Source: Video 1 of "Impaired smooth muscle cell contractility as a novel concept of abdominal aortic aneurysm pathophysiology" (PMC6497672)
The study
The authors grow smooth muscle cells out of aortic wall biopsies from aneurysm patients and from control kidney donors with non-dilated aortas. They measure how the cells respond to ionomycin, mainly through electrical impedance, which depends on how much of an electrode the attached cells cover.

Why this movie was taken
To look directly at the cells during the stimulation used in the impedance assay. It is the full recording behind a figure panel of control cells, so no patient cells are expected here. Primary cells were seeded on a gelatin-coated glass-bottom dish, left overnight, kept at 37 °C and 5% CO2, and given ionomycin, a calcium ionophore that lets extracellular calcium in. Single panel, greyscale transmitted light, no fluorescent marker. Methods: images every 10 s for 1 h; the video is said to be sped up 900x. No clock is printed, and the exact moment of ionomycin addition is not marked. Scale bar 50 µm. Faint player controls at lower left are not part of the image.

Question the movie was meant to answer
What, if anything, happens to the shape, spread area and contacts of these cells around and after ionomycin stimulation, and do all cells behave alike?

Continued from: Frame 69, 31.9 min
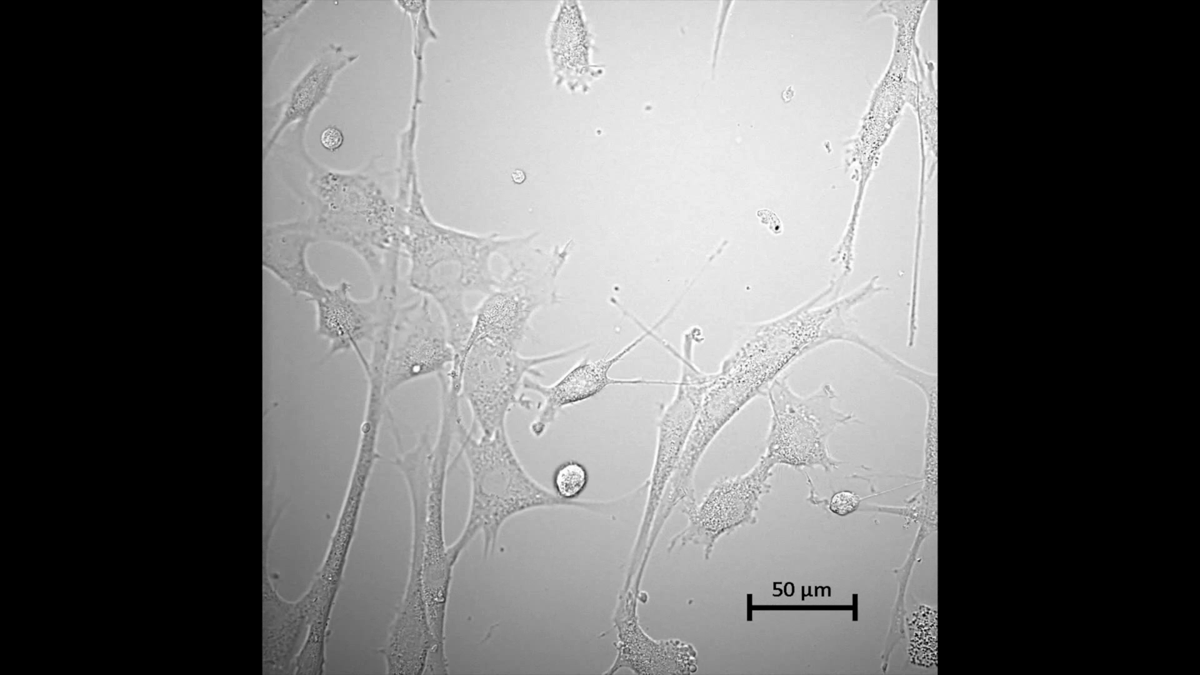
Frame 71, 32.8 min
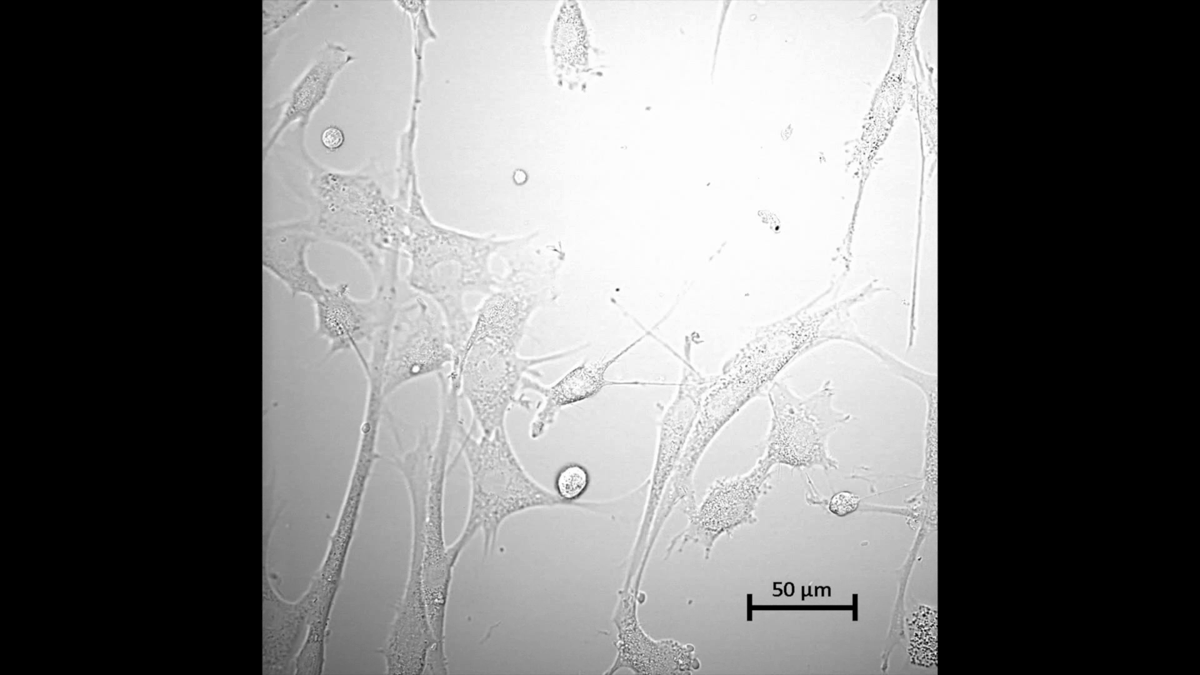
The smooth muscle cells hold their shape and anchorage through this minute, so any force they generate is still balanced by adhesion. The long spindles, the gap's rim, the central cell's thin sideways link and the compact cell's tether all persist, and the fibre-bearing cell stays nearly round without withdrawing its fibres. The blebbing cell at the lower margin remains attached but pushes out a new rounded bulge at its right end, so its cortex is still giving way locally between repairs.

The field brightens strongly by 32.8 min, but it only recovers from one dark image, and loose specks shift no more than in other minutes. Nothing here dates an addition of ionomycin. Nor would a quiet minute rule out a response: in human pulmonary artery smooth muscle cells given endothelin-1, contraction measured by impedance builds for about 30 min (PMC5897024). Thin ruffles on the upper cells and the fusiform cell's far process fade where the glare is strongest, so retraction there is unproven.

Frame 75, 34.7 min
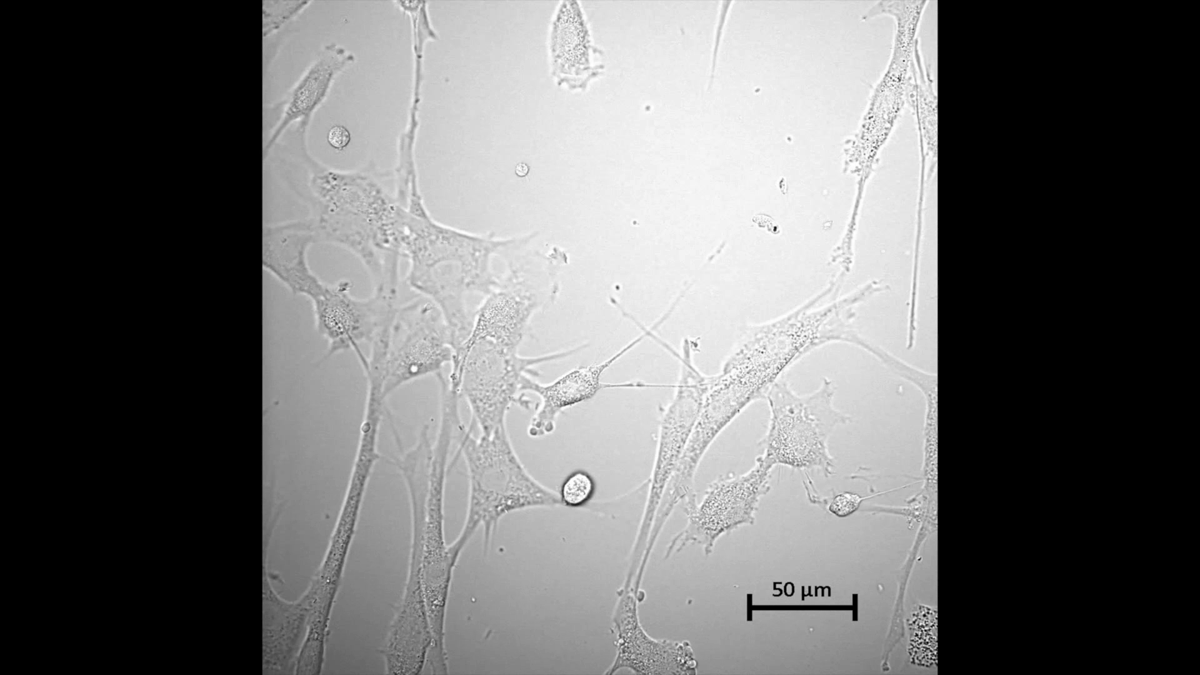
The smooth muscle cells stay anchored through these two minutes. The long spindles, the gap's rim and the central cell's thin link show no shared shortening, although balanced tension would be invisible here.

The responses are local. The short lower process of the small angular cell ends in several rounded knobs by 34.7 min, where it carried only a blunt tip before. These are probably blebs, formed where the cortex yields under actomyosin pressure, so a second cell now blebs besides the one at the lower margin; a focus shift late in the interval may sharpen them. Its long thin process and its thread to the large spindle hold. The fibre-bearing cell changes from nearly round back to a tapered shape, its point drawn along the still-attached fibre. Its earlier rounding was therefore reversible, which fits fluctuating tension or adhesion better than commitment to detachment.

The large round cell creeps about 4 µm and remains weakly attached. The upper cell's ruffled margin is visible again as the glare fades, so no lasting retraction occurred there.

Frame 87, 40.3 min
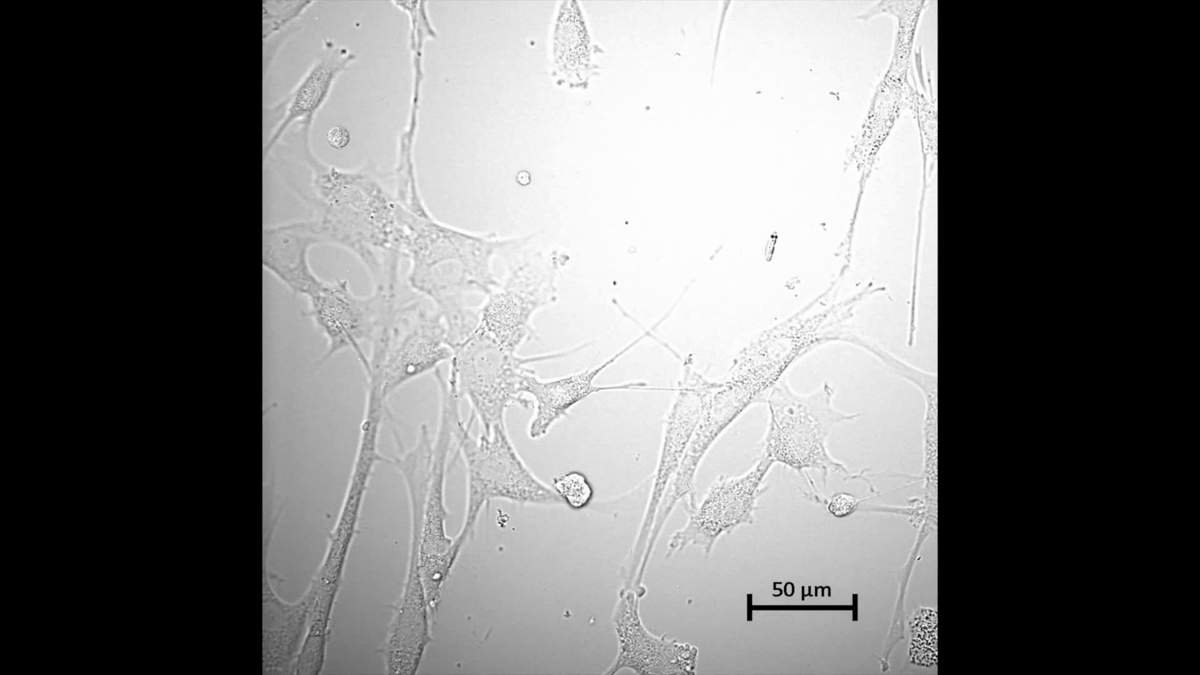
The culture as a whole stays anchored, but one of the slender spindles in the lower bundle now loses its hold at one end. Its lower tail, which ran past the edge of the view, draws up by at least 25-30 µm, mostly after about 38 min, and leaves a pointed end and a granular body. This is the first clear release by a long spindle. Myosin tension probably exceeded the tail's adhesion, but ordinary rear retraction during migration would look the same. The large right-hand spindle also draws in a hooked side process by about 7 µm.

The small angular cell goes the other way. The knobs on its lower process multiply to about 37.5 min and are gone by 40.3 min, leaving a smooth hooked tip, while its body flattens and becomes more angular. The knobs were therefore probably reversible blebs, not the start of collapse.

The large round cell turns from smooth to lumpy by the end, through blebbing or early attachment. The fibre-bearing cell rounds again, another reversible swing. Brightening over the upper cells hides their thin ruffles, and there is still no synchronous shortening.

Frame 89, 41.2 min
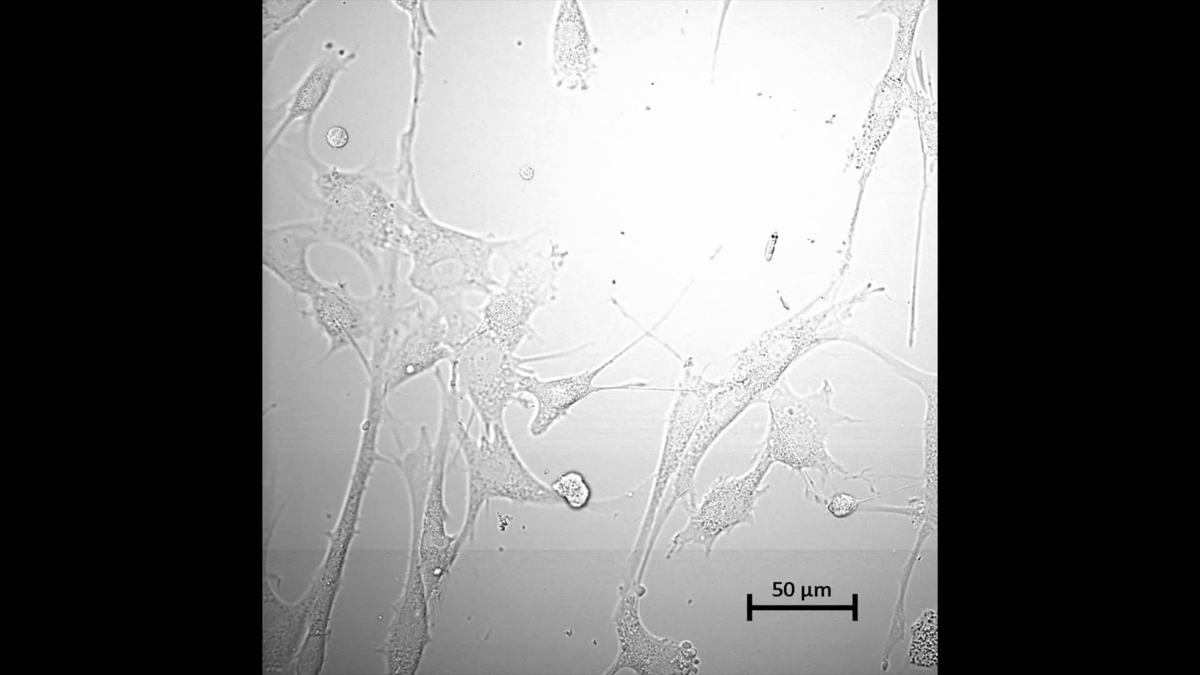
The smooth muscle cells remain anchored through this minute, with change confined to the margins of two cells. The spiky-edged cell draws in the broad, frayed end of its free side, leaving a narrower taper with a thin spike. That is probably a thin lamella retracting while one adhesion still holds its tip. The cell at the lower margin enlarges rounded bulges where lumps were smaller a minute earlier. Its cortex is therefore still yielding intermittently, as expected of a continuing bleb cycle in which pressure and cortical repair alternate.

Faint banding crosses the field and loose particles drift, but no more than in earlier minutes, so this does not date an ionomycin addition. Calcium-driven myosin force could explain both changes, but both cells were already remodelling. The long spindles, gap rim, the central cell's thin link and the fibre-bearing cell hold, and the large round cell stays lumpy.

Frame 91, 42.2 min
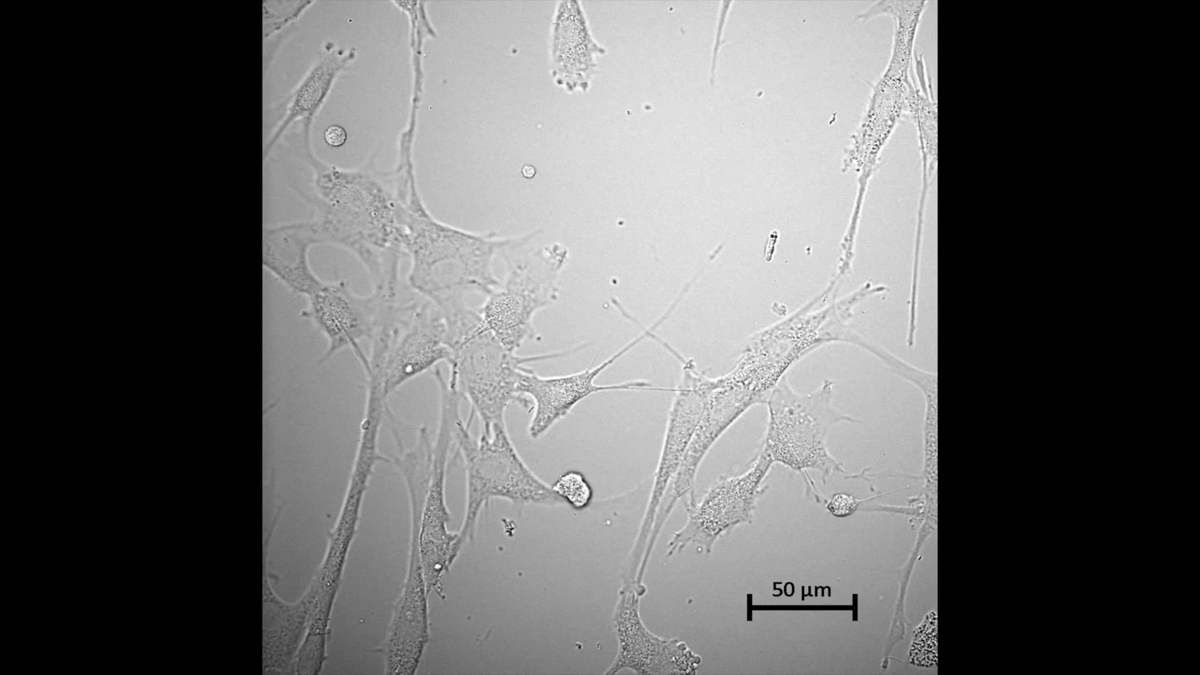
The smooth muscle cells keep their main anchors, while several free margins are remodelled within this minute. The cell at the lower margin replaces its largest round bulge with a tighter cluster of lumps, as expected if some blebs are pulled back by rebuilt cortical actomyosin while others form. The recently released spindle in the lower bundle becomes ragged and knobby at its lower end, and the compact cell's spike into the oval gap shrinks to a small knob. These probably reflect local retraction or blebbing, not shortening of whole cells.

Neither the drift of loose particles nor the drop in brightness is unusual for this recording, so calcium entry has no visible time mark here. Successive distinct images are almost a minute apart, so the true speed of these changes, and the life of any single bleb, cannot be read. The clearing glare reveals knobs on the upper cells, which cannot be called new. The long spindles, gap rim, the central cell's thin link and the fibre-bearing cell persist, so no general contraction has followed yet.

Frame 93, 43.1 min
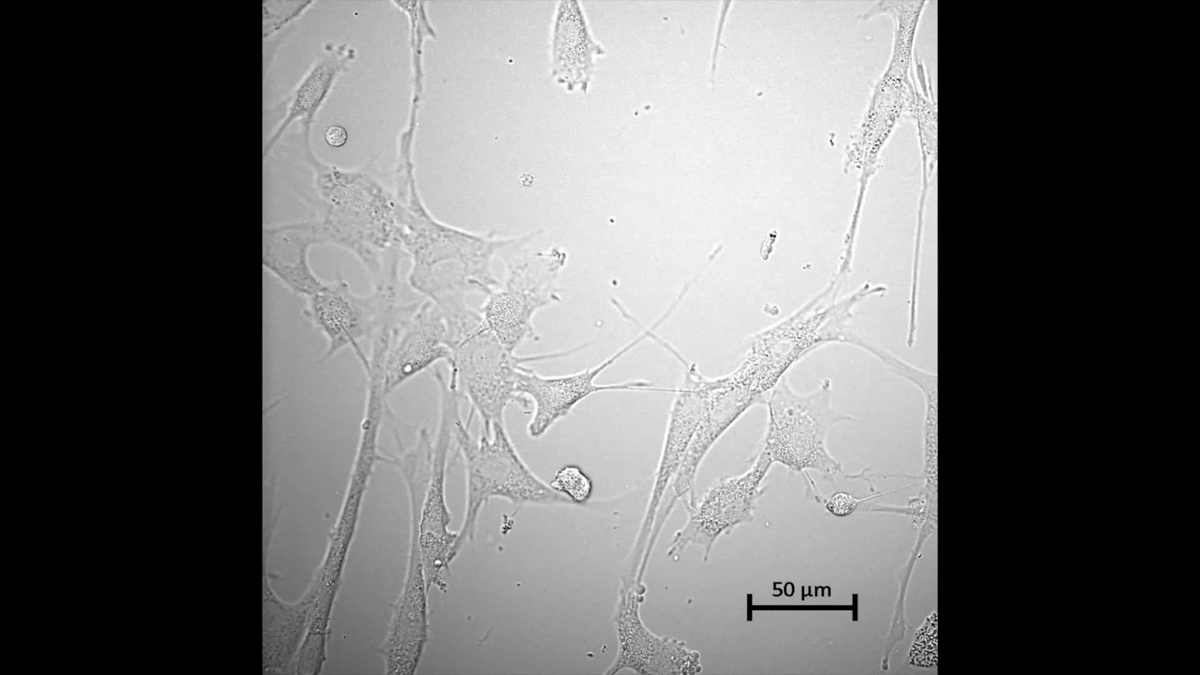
The smooth muscle cells keep their main anchors through this minute, so contractile force still does not exceed adhesion across the culture. The long spindles keep their length, the oval gap its smooth curved rim and the central cell its thin sideways link. The fibre-bearing cell also stays tethered.

The small changes are at weakly held or free surfaces. The large round cell becomes more irregular and slightly elongated while staying against its neighbour's tip, which fits continued blebbing of a poorly spread cell, though rolling could contribute. The compact cell's knob in the oval gap carries a thin spike again, another reversible protrusion cycle. The cell at the lower margin keeps its cluster of lumps, neither smoothing nor collapsing.

The upper field regains some of the brightness it had just lost, and particles drift as in other minutes, so neither points to fresh handling of the dish. There is no shared shortening, and a slow response remains possible.

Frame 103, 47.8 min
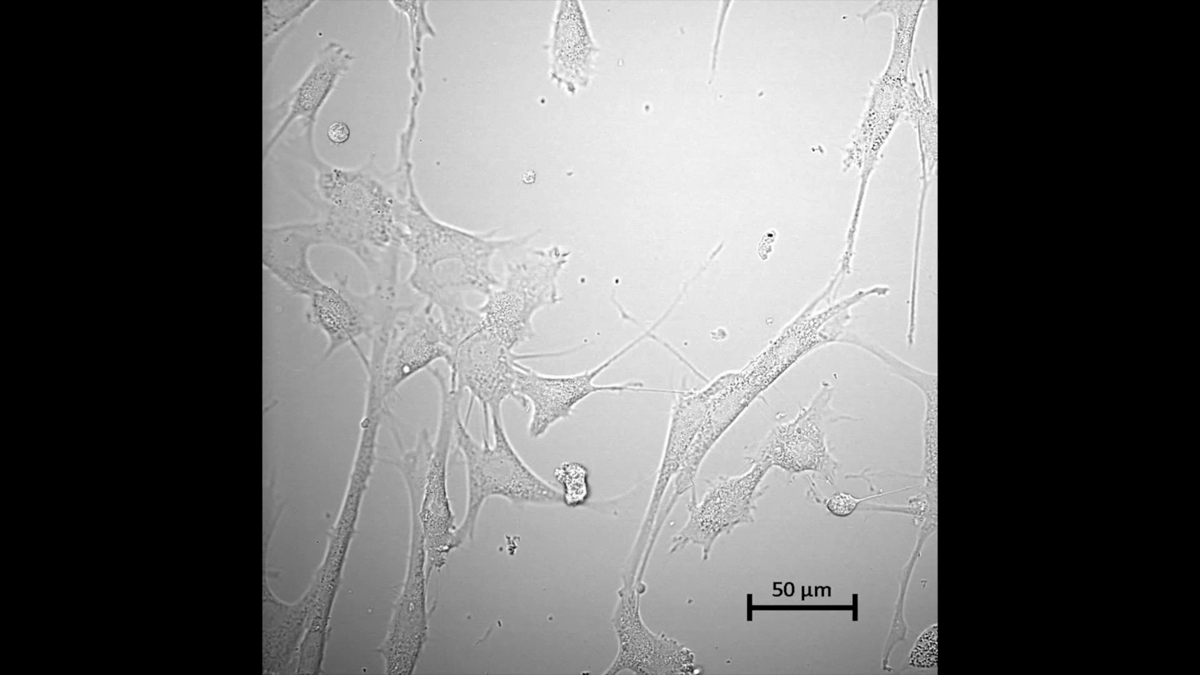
Several smooth muscle cells now give up substrate or tension at different places within five minutes. The large right-hand spindle draws in its free flank by roughly 5-10 µm, mostly before 45 min, and becomes visibly slimmer without shortening. The flat cell that earlier lost its tail then loses its hold against this spindle: its near corner retracts by about 15 µm between the images at 46.9 and 47.8 min, leaving an oblique edge between surviving anchors. The slimming spindle may have added load at that contact, but this is a guess. The released spindle in the lower bundle draws up about 10 µm further, and a slender strand at upper left breaks up into knobs from about 44 min, as a process does when its tension or cytoskeleton fails.

Other margins calm. The knobs on the upper-left and top-centre cells are partly replaced by finer, pointed edges, and the cell at the lower margin loses some lumps, although a slight focus change could exaggerate this. The large round cell becomes squarer and taller, still poorly spread.

The long spindles keep their length, so this is local loss of area, not synchronous shortening. Calcium could contribute, but nothing here dates its entry.

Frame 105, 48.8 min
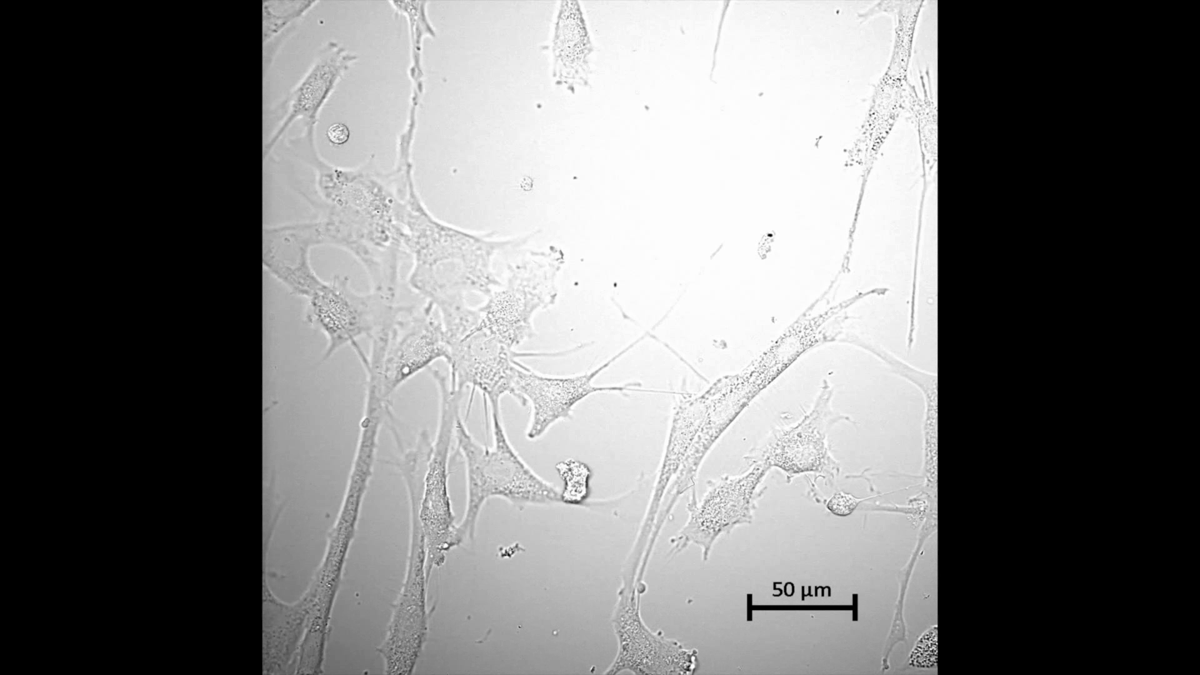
The smooth muscle cells keep their main anchors through this minute, so whatever force they generate is still balanced by adhesion. The long spindles, the oval gap's curved rim, the central cell's thin sideways link and the fibre-bearing cell's tethers all persist. The flat cell keeps its new oblique edge, with little further withdrawal, as expected if its surviving anchors now carry the load. The central cell and the crowded cluster begin to part: the clefts between them widen by 48.8 min and thin strands span them, so the upward process is losing width before it loses hold. The compact cell's fine spikes in the gap are remodelled slightly, and the cell at the lower margin keeps its lumpy end.

The field brightens strongly by 48.8 min, but only back to a level seen several times before, and particles turn and shift as they do throughout. Neither marks an ionomycin addition. The top-centre cell's blunter lower edge and thinner fringes near the glare cannot be read as retraction.

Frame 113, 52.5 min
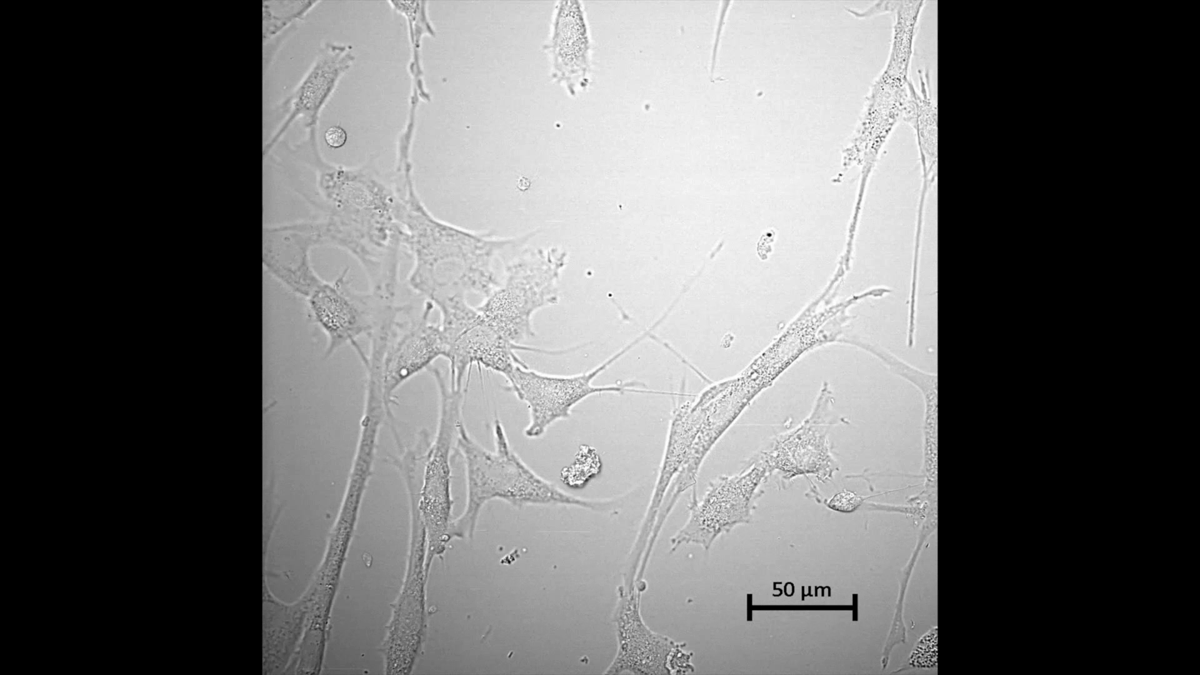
The smooth muscle cells now lose one mechanical link between neighbours. The central cell, against which the large round cell rests, pulls its upward process out of the crowded cluster by roughly 15 µm, most of it by 49.7 min. It leaves a dark, thickened stub and fine strands, probably retraction fibres, still reaching toward the cluster. The facing cluster cell also draws up its lower margin by about 10 µm by 52.5 min. Loss of the shared anchor probably let actomyosin tension shorten both sides. Calcium-driven contraction is one possible cause, but local adhesion failure would look the same, and no marked addition separates them.

At upper left, one arm of the knobbed strand swings free as a dark club by 50.6 min, a second release of a slender process. The large round cell lifts clear of its neighbour's tip by 52.5 min, exposing an intact tapered process, so their attachment was weak. The fibre-bearing cell lengthens again, and the compact cell's knob in the gap becomes a spike, both reversible cycles. The long spindles and gap rim hold as the glare clears, so there is still no shared shortening.

